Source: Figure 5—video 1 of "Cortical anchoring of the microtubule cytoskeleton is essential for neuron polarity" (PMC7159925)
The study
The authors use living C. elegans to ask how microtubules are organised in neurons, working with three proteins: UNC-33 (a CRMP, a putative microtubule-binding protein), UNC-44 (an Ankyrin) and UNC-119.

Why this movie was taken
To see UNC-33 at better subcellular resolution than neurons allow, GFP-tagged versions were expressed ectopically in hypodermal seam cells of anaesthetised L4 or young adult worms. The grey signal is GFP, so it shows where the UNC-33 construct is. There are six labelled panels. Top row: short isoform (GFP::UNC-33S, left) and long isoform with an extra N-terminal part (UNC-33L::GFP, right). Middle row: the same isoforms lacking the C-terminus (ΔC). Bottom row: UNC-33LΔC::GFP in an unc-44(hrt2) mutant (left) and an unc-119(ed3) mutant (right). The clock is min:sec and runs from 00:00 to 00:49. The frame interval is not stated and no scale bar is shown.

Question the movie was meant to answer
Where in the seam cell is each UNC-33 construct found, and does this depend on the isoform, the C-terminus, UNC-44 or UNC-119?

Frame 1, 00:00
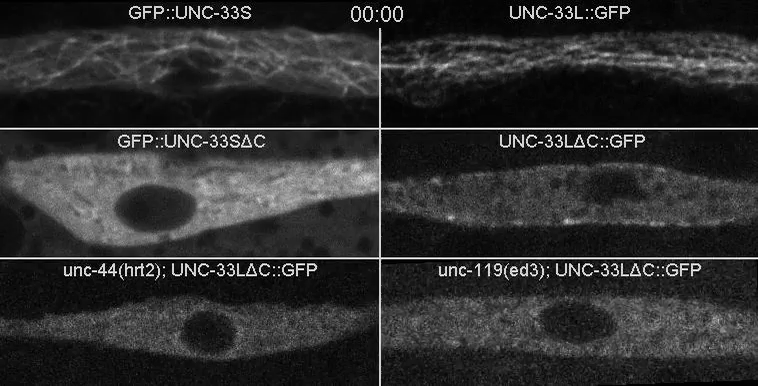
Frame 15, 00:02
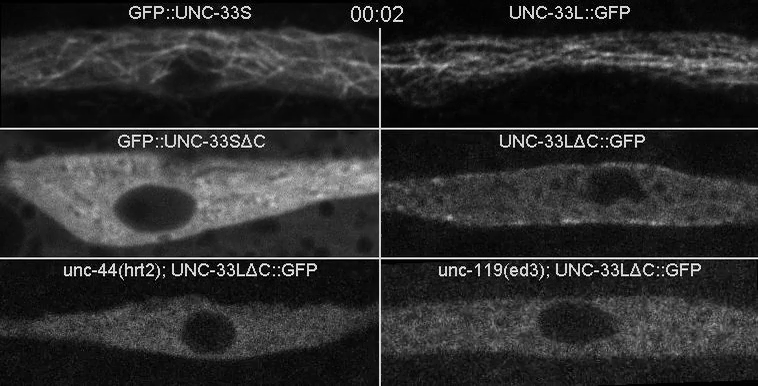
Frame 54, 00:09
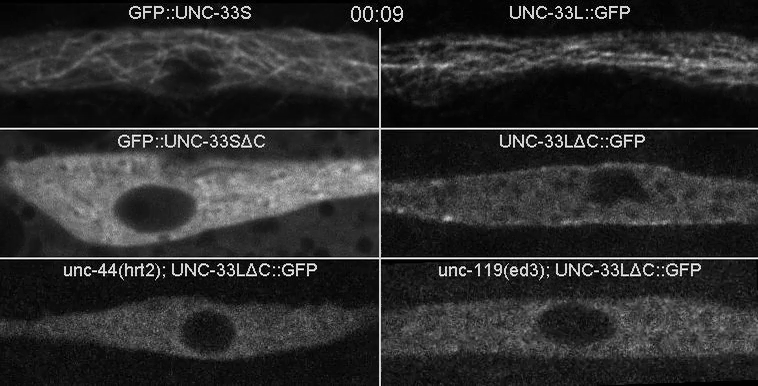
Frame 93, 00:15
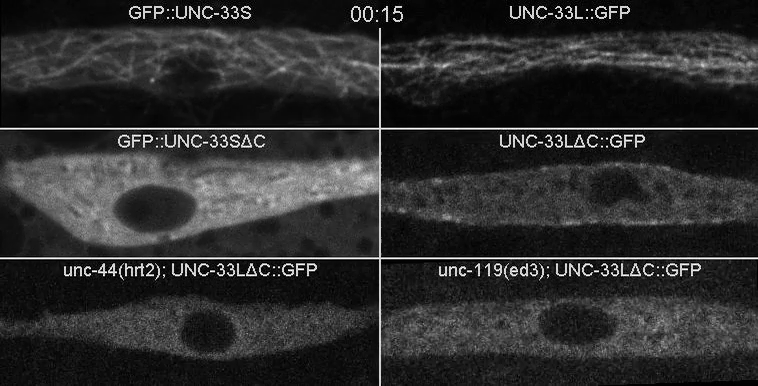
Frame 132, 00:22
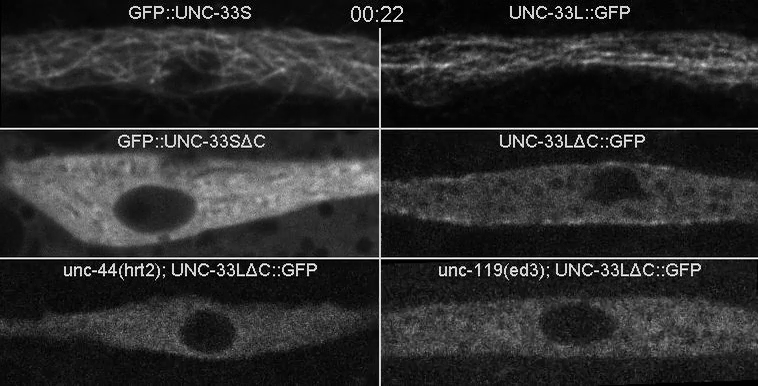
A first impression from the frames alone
UNC-33L filaments are aligned and nearly static, while UNC-33S filaments form a crisscrossing network with ends that grow and shrink. Frames: UNC-33L tracks keep almost the same layout for 49 s and run along the cell's long axis. UNC-33S strands cross at many angles, and several lengthen, disappear or strengthen within seconds. The background asks where each isoform sits, not whether the isoforms differ in filament turnover or alignment. Inference: because UNC-33LΔC alone goes to the cortex, the long N-terminal part could tie UNC-33L-coated microtubules to the cortex, aligning and stabilising them, while UNC-33S would coat untethered, dynamic ones. Alternatives are higher UNC-33L dose, bundles that hide single ends, a different focal plane (UNC-33L cortical, UNC-33S around the nucleus), or different GFP position (N-terminal versus C-terminal). One cell per isoform.

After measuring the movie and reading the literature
Long UNC-33 marks stiller filaments than short
In one worm skin cell each, filaments labelled by the long form of the microtubule-binding protein UNC-33 lie more parallel and change much less over 49 seconds than filaments labelled by the short form, but one cell each cannot say why.

The tests that would decide the cause are missing: no full-length long isoform in mutant seam cells, no second cell, no matched dose or depth. What follows concerns one cell per isoform.

UNC-33 binds microtubules by its C-terminus. The long isoform's extra N-terminus is linked by UNC-119 to the cortical ankyrin UNC-44. The first reader saw still, parallel long-isoform filaments and a changing short-isoform network with growing and shrinking ends.

The contrast is real in these two cells. Long-isoform filaments are better aligned (order 0.90 against 0.67), although the short-isoform network is also mainly longitudinal. Over 47.5 s the pattern keeps a self-correlation of 0.93 for the long form and 0.74 for the short, after correcting motion, with the same direction in all four quarters. Longitudinal pixels alone still differ (0.95 against 0.78) and noise is equal. When the short-form cell's motion was imposed on the long-form movie, the correction restored 0.93; a blur ramp lowered it only to 0.91. Appearing and vanishing strands number 102 against 0, but the detector misses fluctuations of half strength, so weaker turnover inside dense bundles is not excluded.

Ends that grow and shrink are not established. Strands lengthen and vanish by eye, but kymographs gave no clean tracks and the best automatic hits sat at the slowest speed tested.

The tether is a fair guess, about 30%. It predicts immobility, and in neurons the long form is more immobile than the short and microtubules slide when the complex is lost. Three results weaken it. Neuronal plus-end catastrophe does not rise without the complex, so the tether is not known to suppress turnover, which is what the short-form cell seems to show. The short form is itself about 60% immobile in neurons and loosens in the mutants. And the microtubule pattern in the unc-44 cell body falls only modestly (0.73 against 0.90). Focal plane and array dose are about as likely. Tag position is removed as a rival: GFP sits at the same junction in all constructs.

The paper shows these cells in Figure 5B without comparing alignment or persistence. Cortical anchoring that immobilises microtubules is its own neuronal conclusion, and normal seam cells are known to have a meshwork. What remains new is a small, unremarked difference between two cells that merits a mutant test.

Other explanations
1. Different focal plane or region, about 30%. For: the S plane includes the nucleus, the L plane is a narrow band without a clear central nucleus. Against: S is lower in all 4 quarters, including those away from the nucleus, and in longitudinal pixels alone; depth remains unknown.
2. Dose and bundling, about 25%. For: extrachromosomal arrays, uncontrolled dose; L has little diffuse signal and about 3 times the gradient energy; CRMP2 bundles microtubules (abstract); weak change in L would be missed. Against: nothing measured.
3. Stage, L4 or young adult, seam fusion or cell-to-cell variation, about 12%. For: n = 1 each. Against: nothing measured.
4. Sample motion or focus drift, about 3% as sole cause. For: S moves more. Against: the motion and blur controls.
5. GFP at different ends: excluded in the strict form. GFP is inserted at the start of the S sequence in all constructs: N-terminal in S, internal in L, same junction.

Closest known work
Nearest: PMC7159925 (source, opened). Same movie; tether and isoform-specific immobility shown in PVD neurons. Left as new: only that the two isoforms' filaments differ in alignment and persistence in seam cells, 1 cell each.
PMC7904166 (passages opened): UNC-33 organises microtubule bundles in PVD cell bodies and only UNC-33L rescues. Differs: neurons, no filament persistence by isoform.
PMC7755398 (passages opened): seam cells form a microtubule meshwork with EBP-2 growth. Differs: no UNC-33, L2 larvae.
PMC6839619 (passages opened): ankyrin-G brings microtubules to the membrane in COS-7 cells, TRIM46 makes stable parallel bundles. Same principle, other proteins.
PMC5797184 and PMC6060177 (abstracts in search only): CRMP2 bundling; Ank3 loss raises EB3 dynamics.

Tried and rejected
As sole causes: repeated frames, saturation, bleaching; noise and orientation; drift and deformation; progressive blur. End growth from kymographs: inconclusive. Tag position: rejected by construct maps. Literature: 8 searches, no isoform comparison of filament persistence in seam cells found among open papers; titles and abstracts only. The first submission said 9 searches; that was a miscount.

